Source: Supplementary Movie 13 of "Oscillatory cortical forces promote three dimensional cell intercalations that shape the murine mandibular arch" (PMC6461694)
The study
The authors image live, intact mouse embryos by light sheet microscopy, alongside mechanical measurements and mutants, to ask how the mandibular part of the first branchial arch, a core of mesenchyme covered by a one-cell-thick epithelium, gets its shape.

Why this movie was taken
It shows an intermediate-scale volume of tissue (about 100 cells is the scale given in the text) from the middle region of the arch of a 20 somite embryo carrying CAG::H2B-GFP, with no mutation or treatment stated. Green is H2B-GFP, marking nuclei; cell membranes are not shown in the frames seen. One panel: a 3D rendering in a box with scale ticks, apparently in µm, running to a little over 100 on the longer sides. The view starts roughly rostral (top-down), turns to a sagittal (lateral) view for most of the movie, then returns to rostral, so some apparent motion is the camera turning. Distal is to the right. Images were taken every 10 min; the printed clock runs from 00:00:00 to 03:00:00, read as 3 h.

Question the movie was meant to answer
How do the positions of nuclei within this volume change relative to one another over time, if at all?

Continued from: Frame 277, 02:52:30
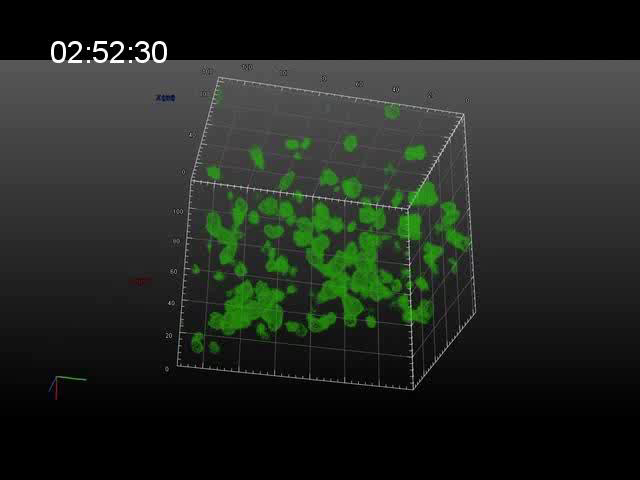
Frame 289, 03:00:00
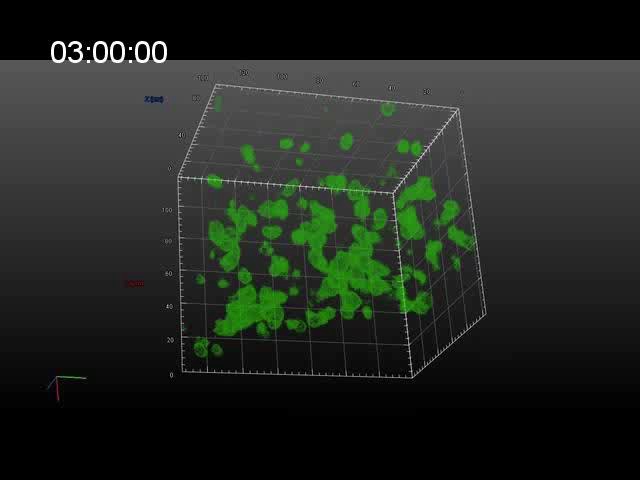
The mesenchymal cells end the movie with more small local shifts inside a preserved overall arrangement, mostly at clock 02:55:00 and 03:00:00, when new stacks appear. A joined pair near the upper distal corner narrows at its waist and parts as the view tilts, with a thin gap already showing before the last stack. These are two nuclei that were separate at 02:44:22 and then came into line, so their joining and parting is mainly a change of angle and is not a division. In the last step the dense distal cluster merges into a more continuous mass, partly through overlap.

The ragged pieces beneath the heart-shaped nucleus last through both new stacks, so they are less likely to be rendering flicker; dying-cell fragments or dim nuclei both remain possible.

Over the whole movie, nuclei do change relative position, most clearly the pair that slid about 15 µm apart, alongside a larger shared distal drift that faded with time. That mobility would permit intercalation, but proving neighbour exchange needs 3D tracking and membranes.

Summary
The arch's mesenchymal core behaves as a loose, mobile cell population carried along as one body. Its H2B-GFP nuclei start scattered (00:00:00). Smooth early changes are camera tilt, while abrupt steps at 00:05:00, 00:10:00 and 00:15:00 suggest jostling by a few micrometres. In the steady view, from about 00:20:00 to 02:35:00, the nuclei advance distally together by roughly 20 µm in all, slowing from about 4 µm to about 1 µm per 15 clock minutes. New nuclei enter proximally and others leave distally. Growth nearby or embryo drift could drive this; the fading pace favours an embryo settling, without proving it.

Within that flow, contacts loosen and tighten. A pair starts to part by 01:05:00, the arch of nuclei opens and closes around 01:40:00 to 02:05:00, and another pair draws apart, its bridge thinning from 02:15:00 and gone by 02:30:00, when its centres lie about 15 µm apart. No clear mitosis was seen. Stacks change every 5 clock minutes, so if sampling was every 10 min, the movie covers about 6 h and true speeds are half those implied.

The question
Nuclei do change position relative to one another, so the movie answers partly. The best evidence is the pair that separates between 01:22:30 and 02:30:00 under a steady camera: its members move in opposite directions across the arch, which shared drift cannot produce, and the distal one closes on a different nuclear profile. The pair is unusual. Once shared drift and overall compaction are subtracted, a typical tracked nucleus strays only about 1.5 µm in 45 clock minutes, and nine in ten stray less than about 3 µm. The frames at 00:00:00 and 03:00:00 share a viewpoint and show a clearly altered arrangement, although turnover through the box contributes.

Most nuclei therefore keep their neighbours over short intervals. Other work from the same system reports oriented, largely centripetal intercalation in the proximal and middle arch [PMC7327709]. The mobility here would permit that, but overlap in depth, no membranes and no 3D tracks leave neighbour exchange and its direction unproven.

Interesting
First, nuclear spacing in the steady view shrank by about 13% across the arch and about 10% along it, fastest early on. The narrowing fits convergence, but the matching shortening does not fit simple convergent extension. Compaction, lengthening in the unseen depth, or the tissue turning out of the viewing plane could explain both. Confidence in the apparent shrinkage is moderate and in its cause low; 3D tracking with strain mapping would test it.

Second, nuclei form larger connected masses at 03:00:00 than at 00:00:00 from the same viewpoint. The closer spacing supports some real packing, or denser tissue may have entered the box. Brighter rendering is a serious alternative, because about half of the sudden thickening at 02:30:00 reversed by 02:35:00, so confidence is low. Segmenting nuclei with a fixed threshold and measuring nearest-neighbour distances would help.

Third, no clear mitosis appeared, although embryonic mesenchyme usually cycles fast enough that about 100 cells should yield several divisions in 3 h. Coarse rendering and sampling probably hid them, and the separating pair could be daughters of an unseen division, though their unequal sizes argue against it. Confidence in genuinely low proliferation is very low; phospho-histone H3 staining, EdU labelling and faster imaging would test it.

